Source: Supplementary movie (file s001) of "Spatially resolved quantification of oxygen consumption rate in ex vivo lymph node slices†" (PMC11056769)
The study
The authors place 300 µm slices of lymph node from naïve C57BL/6 mice on an oxygen-sensing glass coverslip in a closed perfusion chamber at 37 °C, and image the sensor to measure oxygen consumption in different regions of the tissue.

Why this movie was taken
It belongs to the time-lapse oxygen assays. Magenta is B220-Alexa Fluor 647, which marks B cell follicles and, more weakly, sinuses; B220-negative areas inside the tissue were taken as T cell zones. Cyan is the overlay colour the paper uses for the PdTFPP oxygen sensor under the slice, brighter when local oxygen is lower. Before imaging, the chamber is perfused for 5 min with oxygenated PBS. The file has no descriptive caption, so the condition is unsure: live slice with flow stopped, live slice under continuous flow, or ethanol-killed control. Single panel, 61 frames, 5 s apart, 0 to 5 min (printed clock). Scale bar 200 µm.

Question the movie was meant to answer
Does the oxygen sensor signal change over 5 min under this slice and, if so, where and when?

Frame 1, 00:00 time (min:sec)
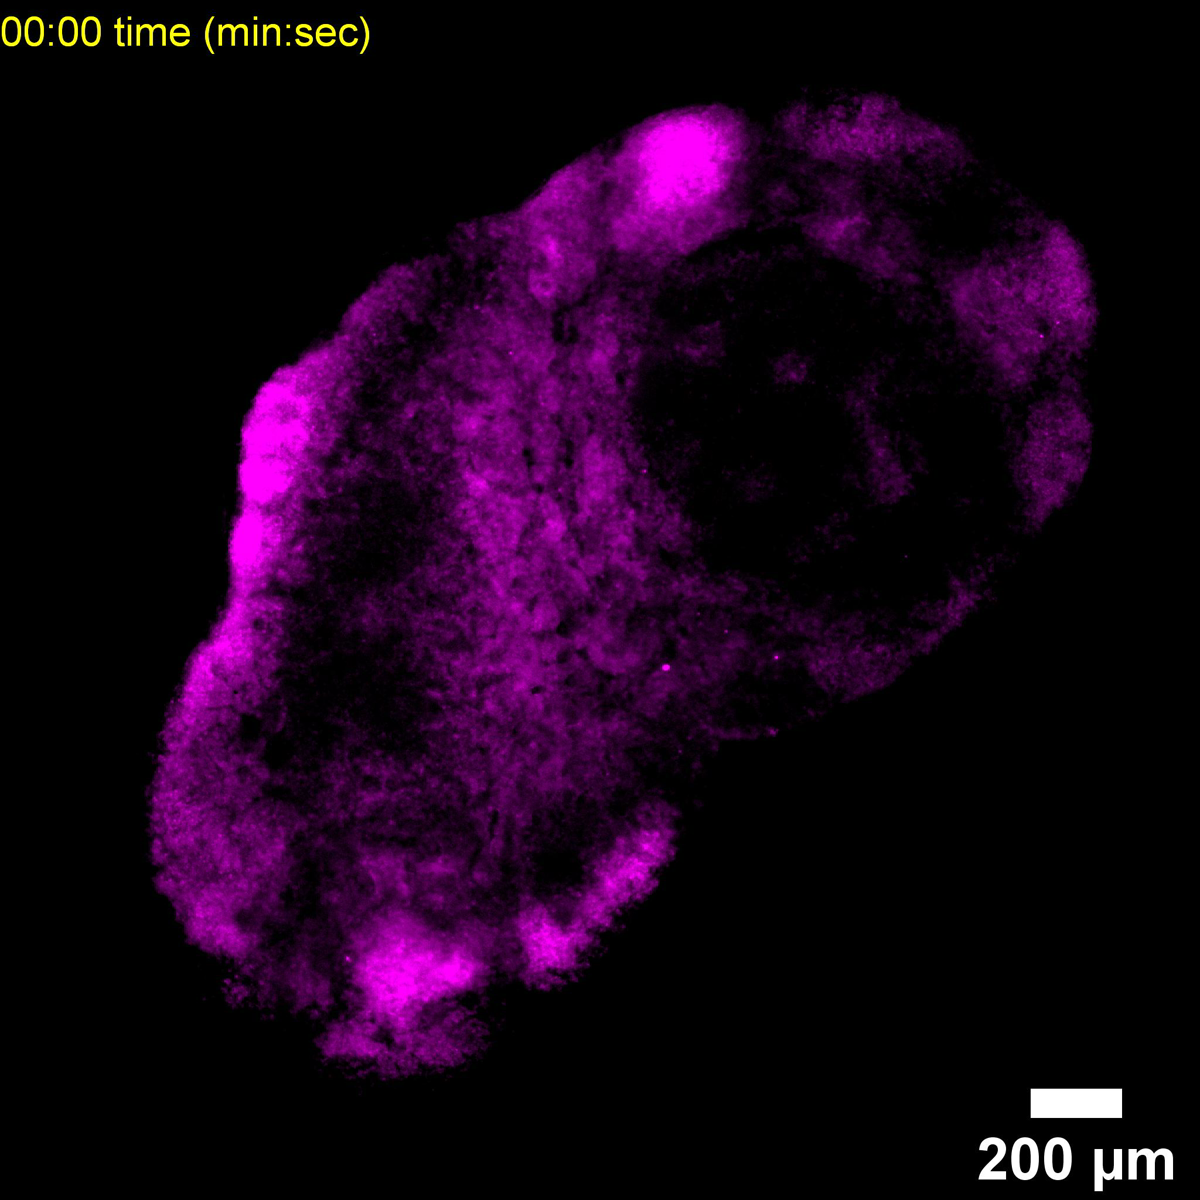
This 300 µm lymph node slice is packed mostly with resting lymphocytes, which respire at a modest rate through their mitochondria. B220 staining maps the compartments: B cells form bright follicles along the outer cortex, and the weaker, mottled band through the middle, broken by small gaps, is probably medullary cords and sinuses. The B220-negative areas between them, including a large one in the rounded lobe, would count as T cell zones, though staining alone cannot show that T cells fill them.

In the living animal, blood flow replaces the oxygen that these cells use. In the slice, supply depends on diffusion from the surrounding medium. If flow stops, living cells should draw down the oxygen in the closed chamber, fastest where respiration per volume of tissue is highest. PdTFPP beneath the slice reports this because oxygen quenches its phosphorescence, so its signal rises as oxygen falls.

At time zero no sensor signal is visible in any compartment, as expected just after perfusion with oxygenated PBS, when supply has kept local oxygen high. This does not yet show that the tissue is alive: a dead slice, or one under continuous flow, could look the same. The test is whether sensor signal now builds up, and under which compartments.

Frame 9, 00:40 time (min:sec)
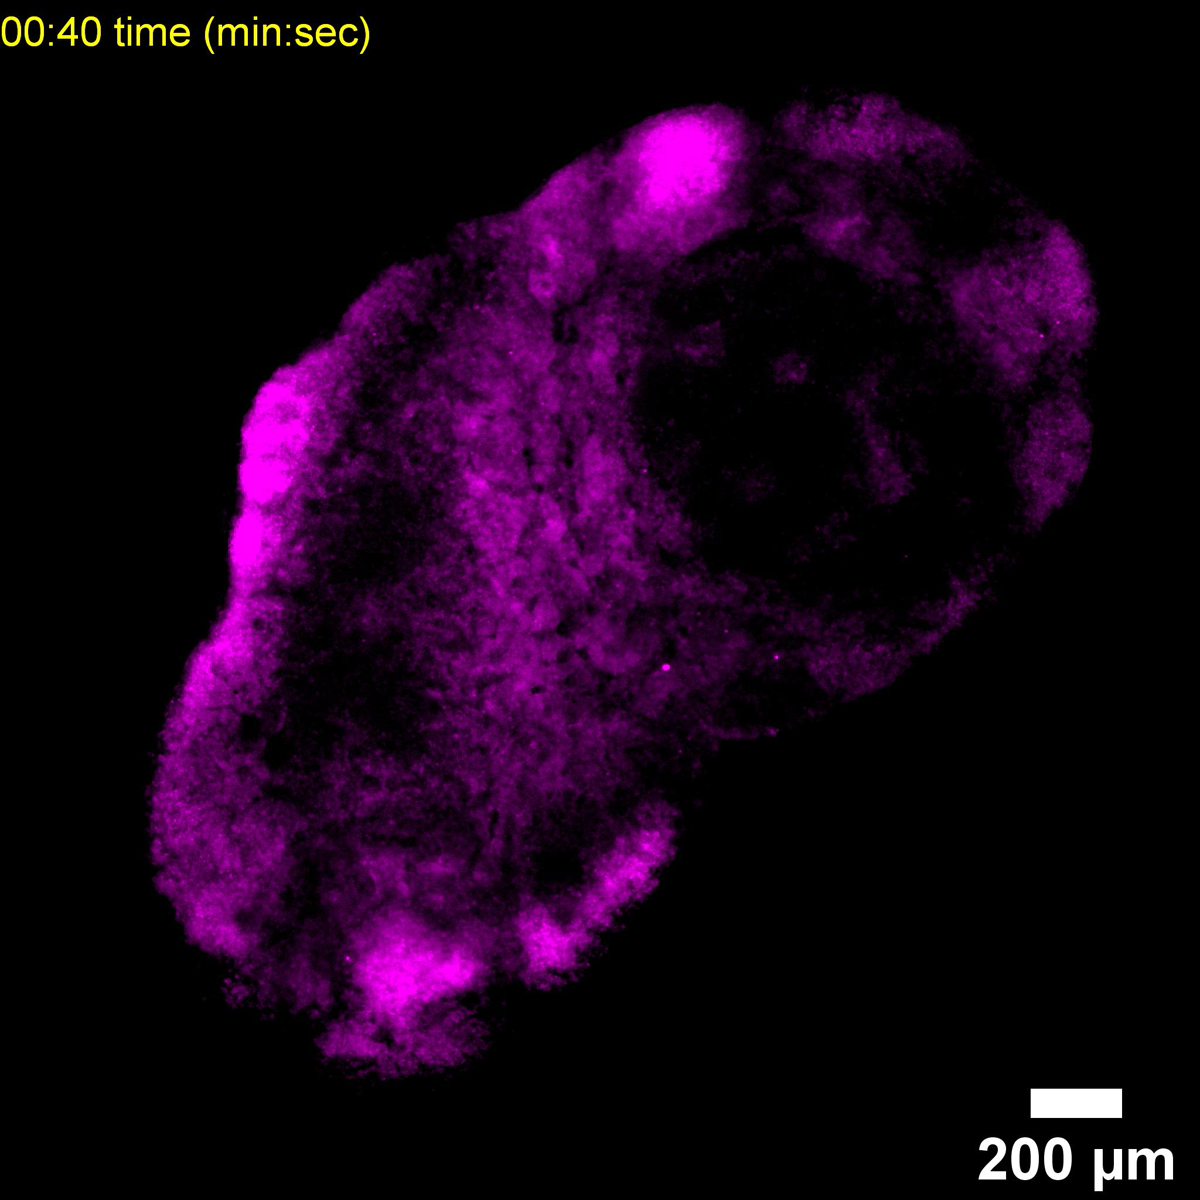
The slice has produced no visible fall in oxygen during these first 40 s: PdTFPP signal is absent beneath the follicles, the B220-negative areas and the weakly stained middle band alike. Oxygen at the sensor has therefore stayed high enough to keep the signal below what is displayed, with no sign of one compartment consuming faster than another.

A slow start is possible, because the oxygenated PBS in the tissue and the medium around it gives the cells a reserve to use up first. Even so, lymph node tissue can start sooner: in two other slices filmed in this study, whose conditions are also unlabelled, signal appeared after 10 to 40 s, mainly beneath B220-negative interiors. This slice already lags behind them. Continuous flow replacing what the cells consume, or killed tissue consuming nothing, would explain that, but one difference in reserve or respiration between slices could too, so 40 s does not decide. The B220 pattern stays in place, so the tissue has not moved; it does not show that its cells are alive.

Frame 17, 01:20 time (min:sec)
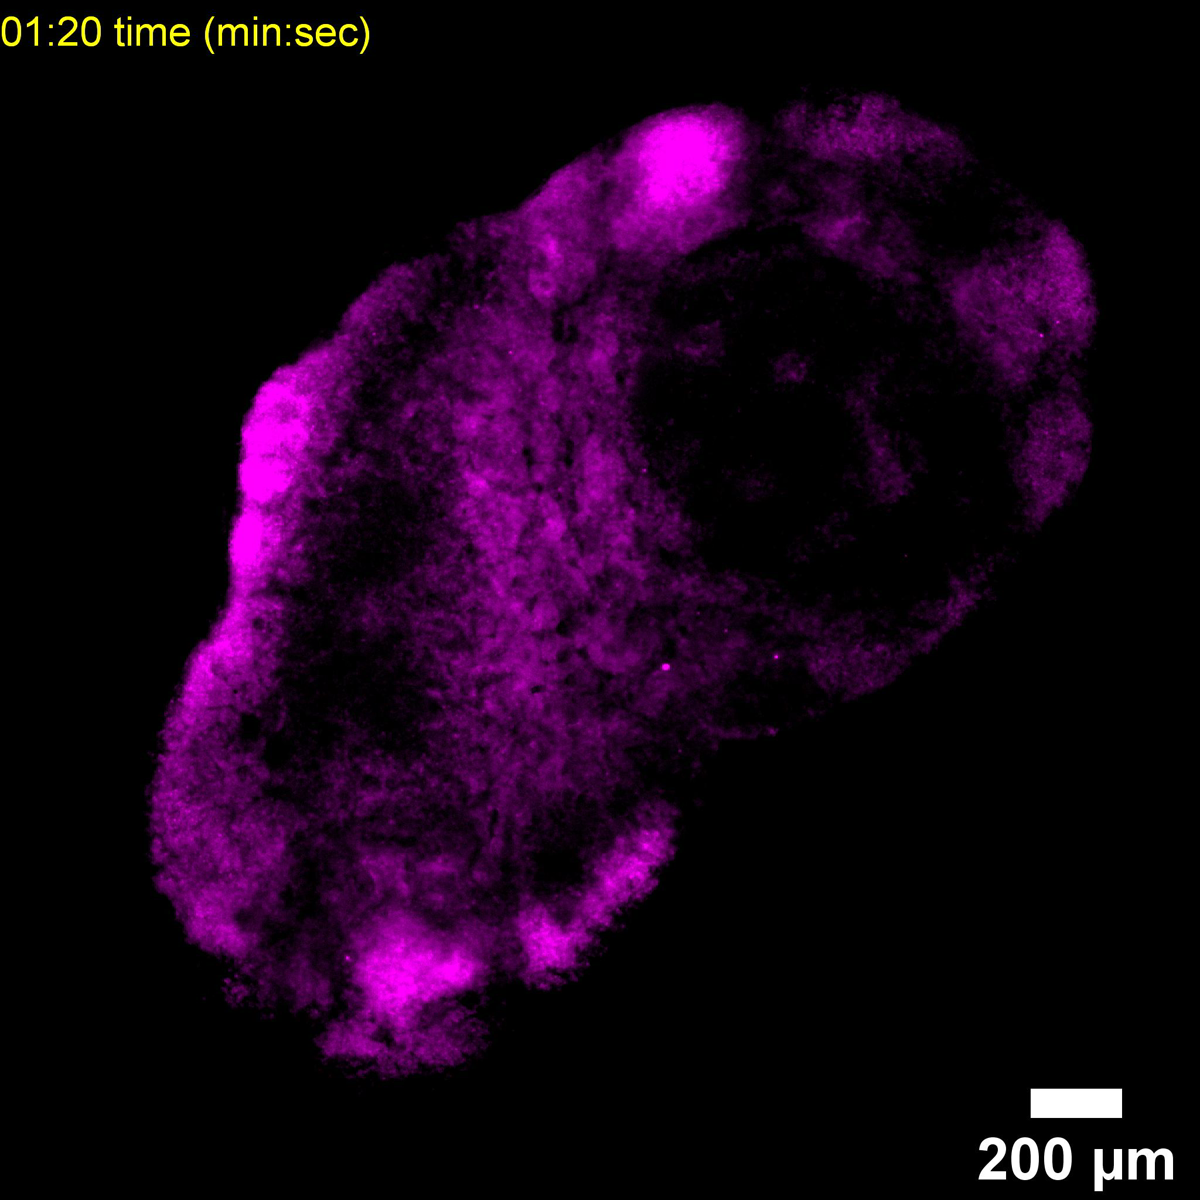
The slice still produces no visible fall in oxygen at the sensor: through 1 min 20 s, PdTFPP signal stays absent beneath the follicles, the B220-negative areas and the middle band, with no compartment drawing ahead.

This longer silence counts against a simple delay. Oxygen should diffuse across 300 µm of tissue in roughly half a minute to a minute, so if flow had stopped over a respiring slice, the loss of supply should by now be reaching the sensor. By this time in the study's two other filmed slices, signal had spread beneath about two thirds of the B220-negative area. Unusually slow respiration, a large reserve in the medium or a less sensitive display could still hide a drop here. Replacement by continuous flow, or no consumption by killed cells, therefore becomes more likely, but the frames cannot separate those two. The B220-stained tissue stays in place to within about a micrometre, which rules out drift as a reason for missing a signal and says nothing about viability.

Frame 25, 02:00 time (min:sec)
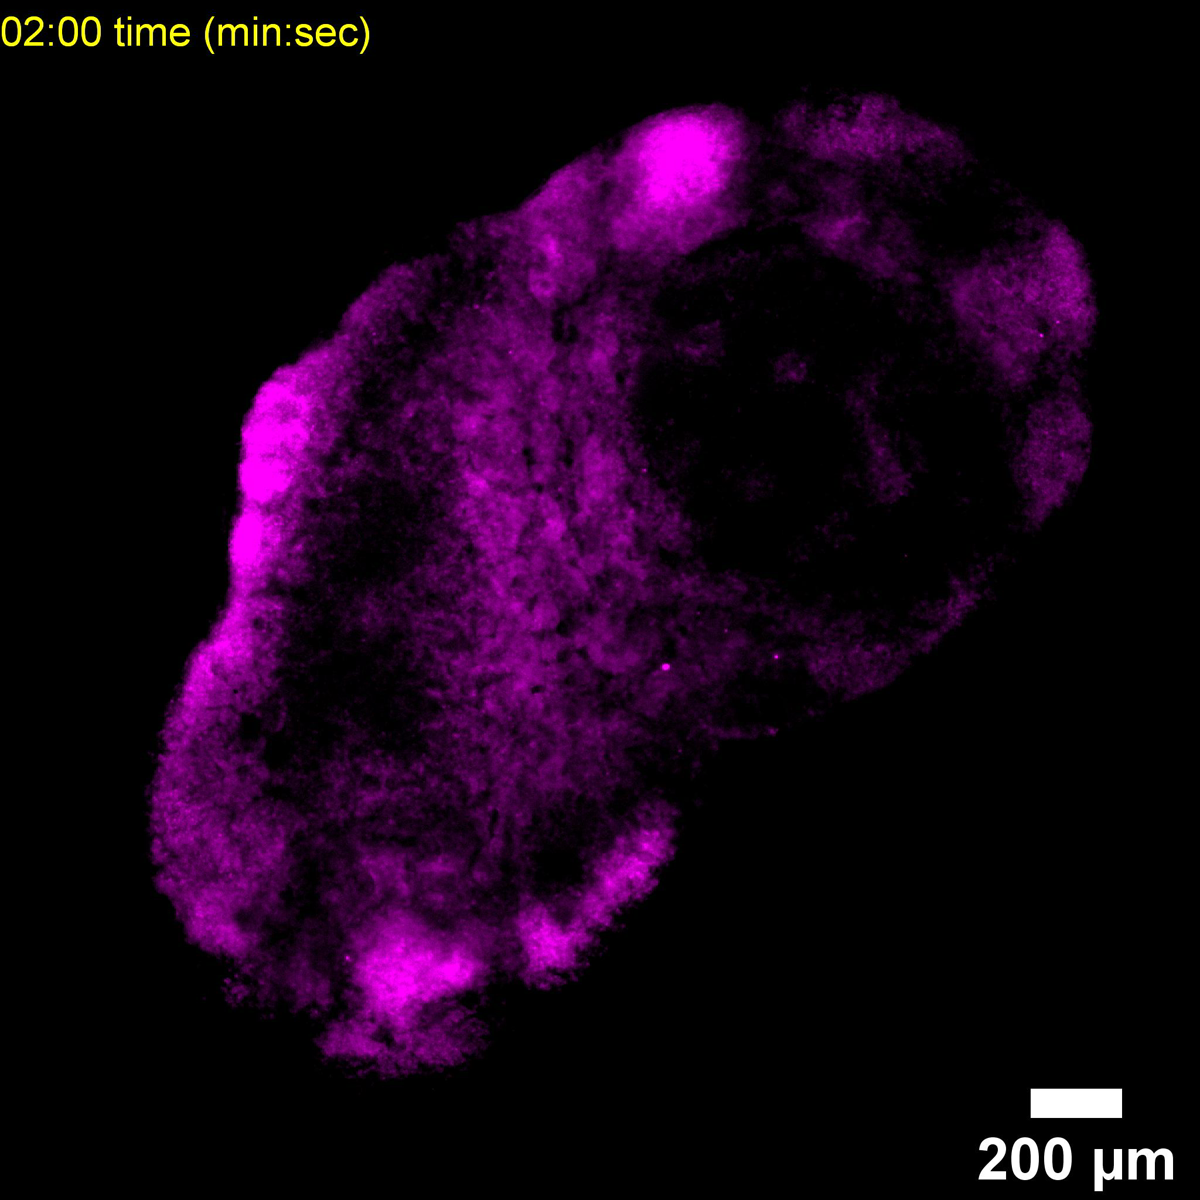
The slice still causes no visible fall in oxygen at the sensor by 2 min: PdTFPP signal has not appeared beneath the follicles, the B220-negative areas or the middle band, so no regional difference in respiration can be read.

Resting lymphocytes each use little oxygen, but a node packs them so densely that a living slice cut off from resupply would probably lose a substantial part of its dissolved oxygen within a couple of minutes. The continued absence therefore further favours killed tissue or continuous flow, without separating them. Live tissue with flow stopped remains possible, because quenching is non-linear: starting from high oxygen, a given loss brightens PdTFPP much less than it would near hypoxia, and the display may hide it.

The one change is in the B220 stain, which has dimmed by about 5% since the start while its pattern stays put. The fluorophore is probably bleaching under repeated imaging, since the study's two other filmed slices dim by as much over the same time; nothing suggests that B cells are leaving.

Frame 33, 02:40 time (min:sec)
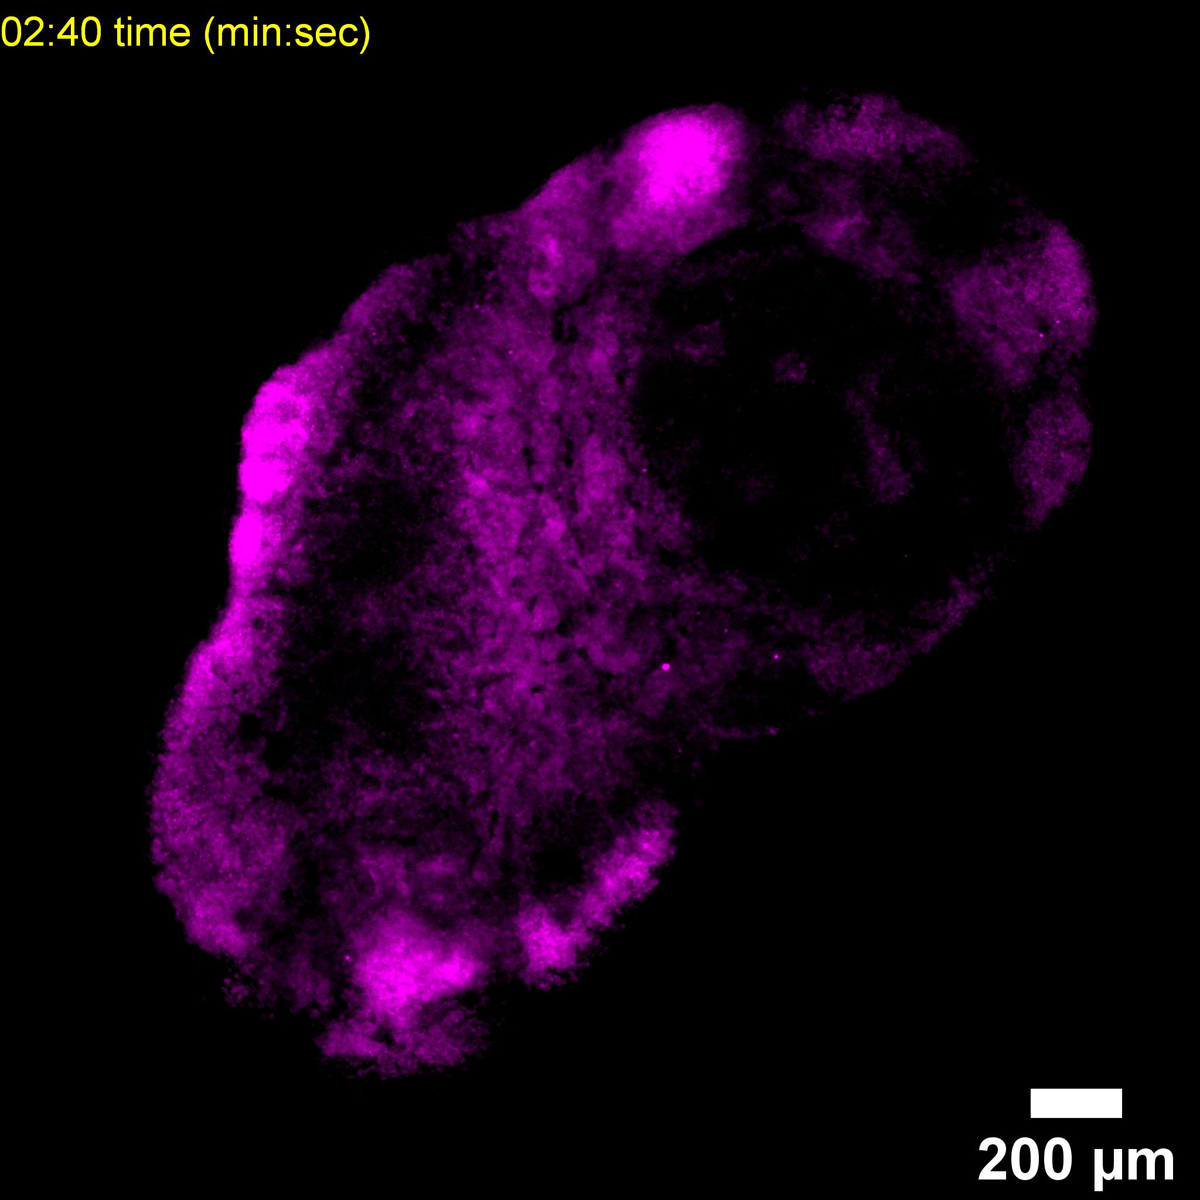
The slice has again caused no visible fall in oxygen at the sensor. From 2:00 to 2:40, no PdTFPP signal appears beneath the follicles, the B220-negative areas or the middle band, and the tissue interior does not separate from its edges.

The glass seals the lower face, so living cells there depend on oxygen diffusing down past other respiring cells. Even under continuous flow they should hold oxygen somewhat lower beneath the tissue than beside it, most of all away from the edges. The absence of such a standing difference does not point to killed tissue, however. No sensor signal is displayed even over bare glass, so a modest gradient would be invisible. The study's two other filmed slices, which later lower their oxygen and so are respiring, also show no tissue signal at time zero, just after perfusion: flow can apparently hold a living slice below what is displayed. Live tissue with flow stopped becomes harder to sustain, but is not excluded.

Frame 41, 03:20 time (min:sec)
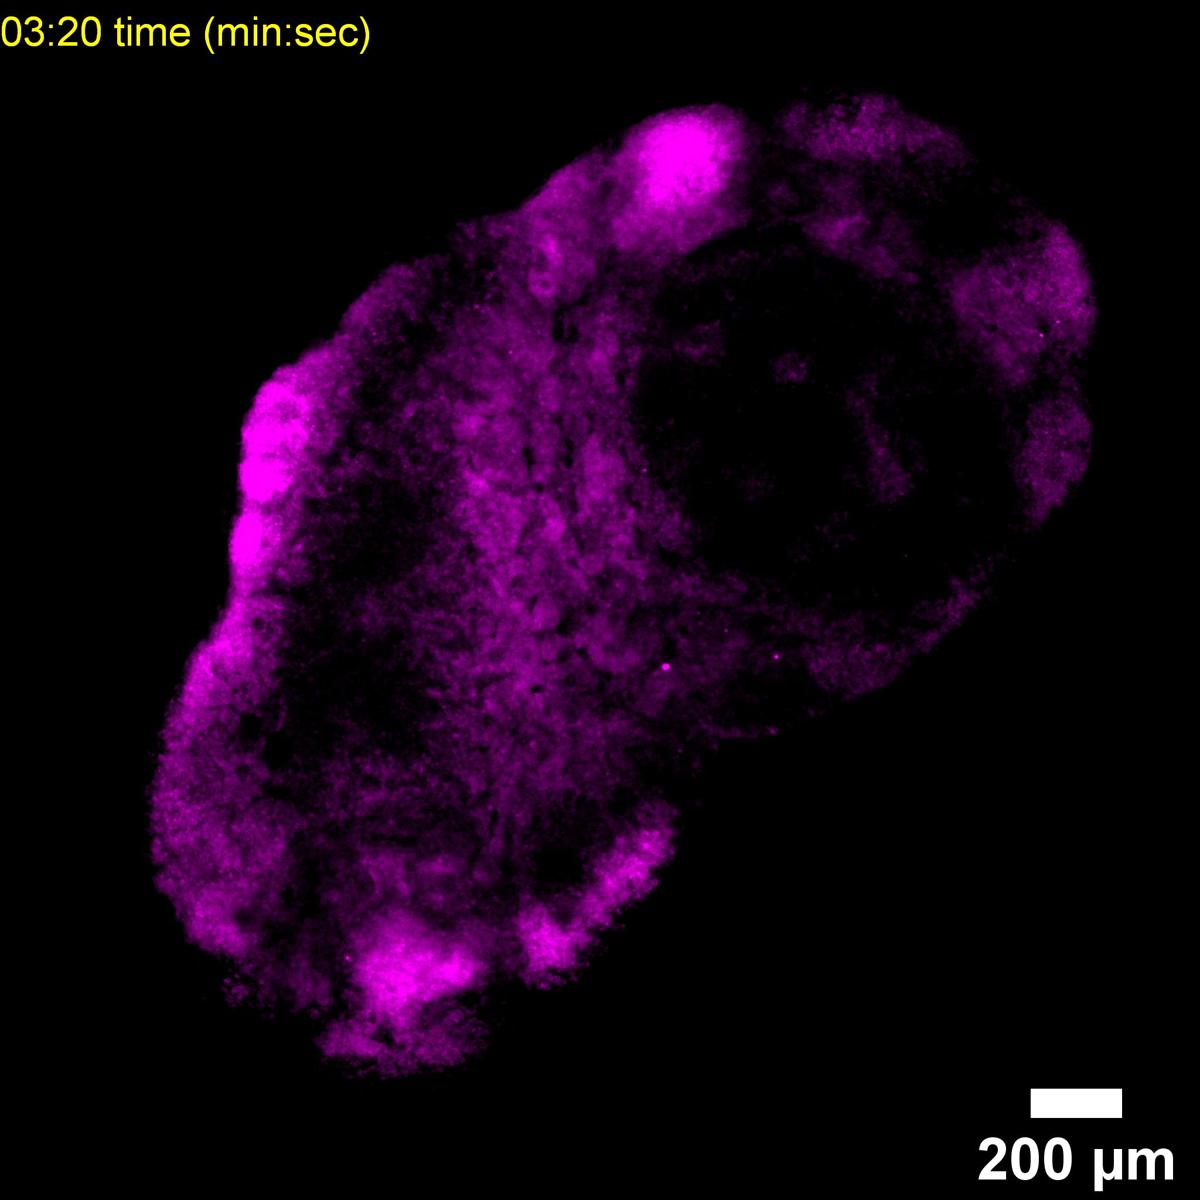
The slice still produces no visible fall in oxygen at the sensor between 2:40 and 3:20. PdTFPP signal stays absent beneath the follicles, the B220-negative areas and the middle band, so B cell and T cell regions cannot be ranked by respiration.

This later silence adds to the earlier one. If live cells were respiring steadily with flow stopped, their losses would add up, and as quenching weakened each further drop in oxygen would brighten PdTFPP more than the last. That steepening need not continue, because falling tissue oxygen also draws more down from the medium above. In the study's two other filmed slices the signal rises steeply once it appears and then spreads outward more slowly. Here neither phase has begun, which makes live tissue with flow stopped less likely still, unless respiration is very slow or the display less sensitive. Killed cells that no longer consume oxygen, or live cells resupplied by flow, both fit. Nothing in this interval separates those two.

